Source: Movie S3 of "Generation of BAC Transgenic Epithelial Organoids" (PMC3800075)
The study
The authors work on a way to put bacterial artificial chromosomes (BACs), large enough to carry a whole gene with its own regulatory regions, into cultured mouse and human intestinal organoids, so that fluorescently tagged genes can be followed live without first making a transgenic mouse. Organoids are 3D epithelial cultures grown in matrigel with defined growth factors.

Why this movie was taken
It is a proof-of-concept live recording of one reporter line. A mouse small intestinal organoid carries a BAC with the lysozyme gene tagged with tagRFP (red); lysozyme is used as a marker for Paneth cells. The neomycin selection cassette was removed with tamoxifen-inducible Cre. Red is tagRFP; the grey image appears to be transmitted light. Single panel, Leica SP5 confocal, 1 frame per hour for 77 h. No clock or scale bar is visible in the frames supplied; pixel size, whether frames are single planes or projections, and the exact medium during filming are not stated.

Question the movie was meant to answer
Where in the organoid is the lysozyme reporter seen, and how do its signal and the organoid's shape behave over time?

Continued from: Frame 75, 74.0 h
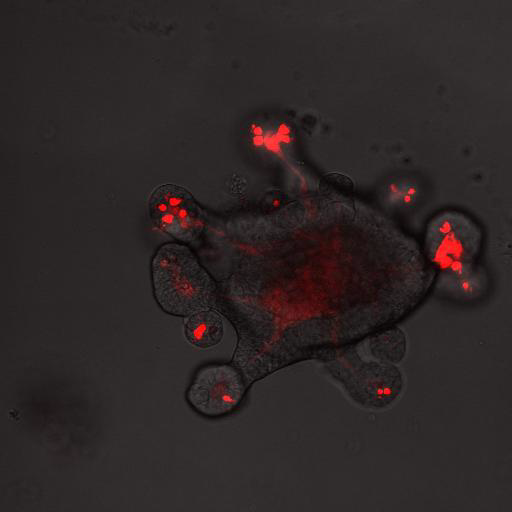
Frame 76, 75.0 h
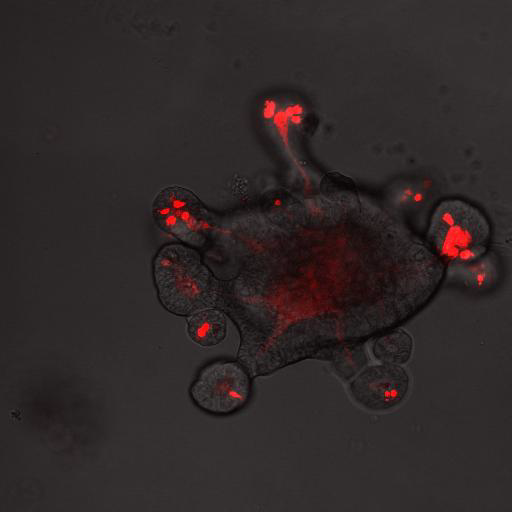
The upper crypt straightens and reaches outward, its head swinging back toward the flank bud while its foot barely moves. The swing I saw at 74 h was therefore a reversible movement, not lasting bending. Head-to-foot distance grows by roughly a fifth in one hour, too fast for division alone; the stalk is more likely unbending, stretching or tilting into the focal plane. The tagRFP thread stays continuous and widens into a funnel beneath the tip clusters, as expected where Paneth cells discharge into a shared crypt lumen.

In the upper corner crypt, neck signal becomes brighter and more continuous toward the sac, strengthening its luminal connection. The streak in the lower bulge's neck is also clearer, and a sharp boundary now sets off its head, through a deepening cleft or a change in tilt.

The flank wall pushes outward, carrying the flank bud with it, and the blurred bud shifts the same way. The dark gap in the flank bud's main mass shrinks to a notch, weakening my suggestion of a lumen there.

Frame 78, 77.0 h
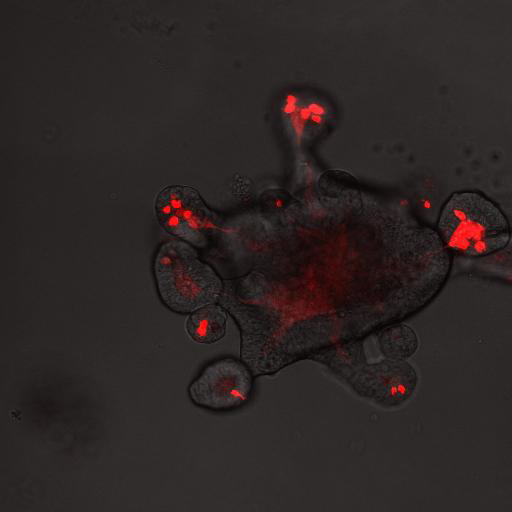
The crypts are still shifting while the central sac changes little. The upper crypt swings further toward the flank bud and stands upright, its Paneth-like clusters keeping their positions around a broadening tagRFP funnel. Its thread thins, then shows a gap in mid-stalk by 77 h, so the crypt lumen may be narrowing or emptying there, or leaving focus.

The flank bud moves outward, and a thin streak again crosses the sac wall to its neck, strengthening the case for a shared lumen. The separate crypt beneath it shows a long stalk by 77 h as its head leaves view, too fast for division alone, so it is mainly swinging or coming into focus.

The lower bulge shows a folded, clear-centred contour at 76 h, like the one at 62–64 h, and is a smooth finger continuous with its neck by 77 h. The sharp boundary I took for a deepening cleft was therefore more likely tilt or focus, and the fleeting contour probably a changing view of its lumen or walls.

By the end, the strongest lysozyme signal lies in crypt heads, and weaker labelled lines run from the lumen toward the upper, upper corner, flank, hooked, lower finger and lower bulge crypts, as expected of secreting Paneth cells whose crypts open into one cavity.

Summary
The organoid is a single-layered sac of intestinal epithelium whose size depends on fluid in its lumen and whose crypts form as local outgrowths. It began as a compact cyst with two strongly tagRFP-positive, probable Paneth cells in its wall (0 h). From about 4 h it inflated, reaching nearly twice its starting width by 27 h, probably through fluid secretion plus some division. Meanwhile one bright cell and a faint cluster became the tips of two buds. The other bright cell broke into granules from 12–15 h, left the wall at 35–36 h and was lost among luminal debris by 45 h, so it was probably shed. A separate faint site on the lower wall persisted and ended in a bud. Swelling stopped between about 30 and 34 h. By 45 h the sac was shrinking quickly while its wall thickened; luminal signal became more concentrated without a large loss, as expected if water was reabsorbed. Around 52 h the sac was back near its original width, with many buds. These lengthened, swung and remodelled until 77 h. The sac changed little until about 70 h, then broadened by about an eighth toward the flank bud.

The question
The movie answers this partly. Strong signal starts in scattered wall cells (0 h) and ends concentrated in discrete cells or granule groups in crypt heads (52, 70 and 77 h), with weaker signal in necks and lumen. That matches Paneth cells in crypts. Total labelled signal changed little overall until about 46 h, apart from a dip at 26–30 h when the buds blurred, then rose about sixfold by 77 h; the flank bud's rose about fourfold from 45 h. More cells in focus and concentrated luminal material mix with real gains in expression or cell number. Without a second marker, the movie cannot prove Paneth identity or separate luminal lysozyme from debris autofluorescence.

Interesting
1. Widespread budding became obvious during and after deflation, although two buds began during swelling. The labelled lumen's area in the image fell by about two-thirds from 37 to 52 h. In other organoids, lumen shrinkage at the onset of morphogenesis is needed for crypt budding, and inflating the lumen early impairs it (PMC11999871). A histone-labelled organoid of this study (Movie S1) also swelled, shrank and then showed necked buds, but a tubulin-labelled one (Movie S2) budded without such a collapse. The order is clear, the cause uncertain. Draining the lumen early, or sustaining swelling with prostaglandin or forskolin, would test it.

2. Labelled threads run between crypt heads and the lumen, faintly from 44–48 h, clearest in the upper crypt at 70 h, and toward six crypts by 77 h. The upper thread stays continuous while its crypt bends, until a gap appears at 77 h. They probably mark secreted lysozyme in narrow lumens; I am moderately confident, though slender cells remain possible. Z-stacks with a membrane label, luminal dye and carbachol, which makes enteroid Paneth cells release most granules within minutes (PMC6389922), would distinguish these.

3. Reporter and budding are linked, but loosely in time. Several sites carried signal before they protruded, one bright cell was apparently shed instead, the lower finger's thick patch was visible before its speck, and two buds gained visible signal only after forming. By 77 h most buds carried reporter. Paneth cells may promote budding without having to appear first. My confidence is low because cells could lie out of focus. 3D tracking with Lgr5 and Paneth markers, plus single-cell ablation, would test this.

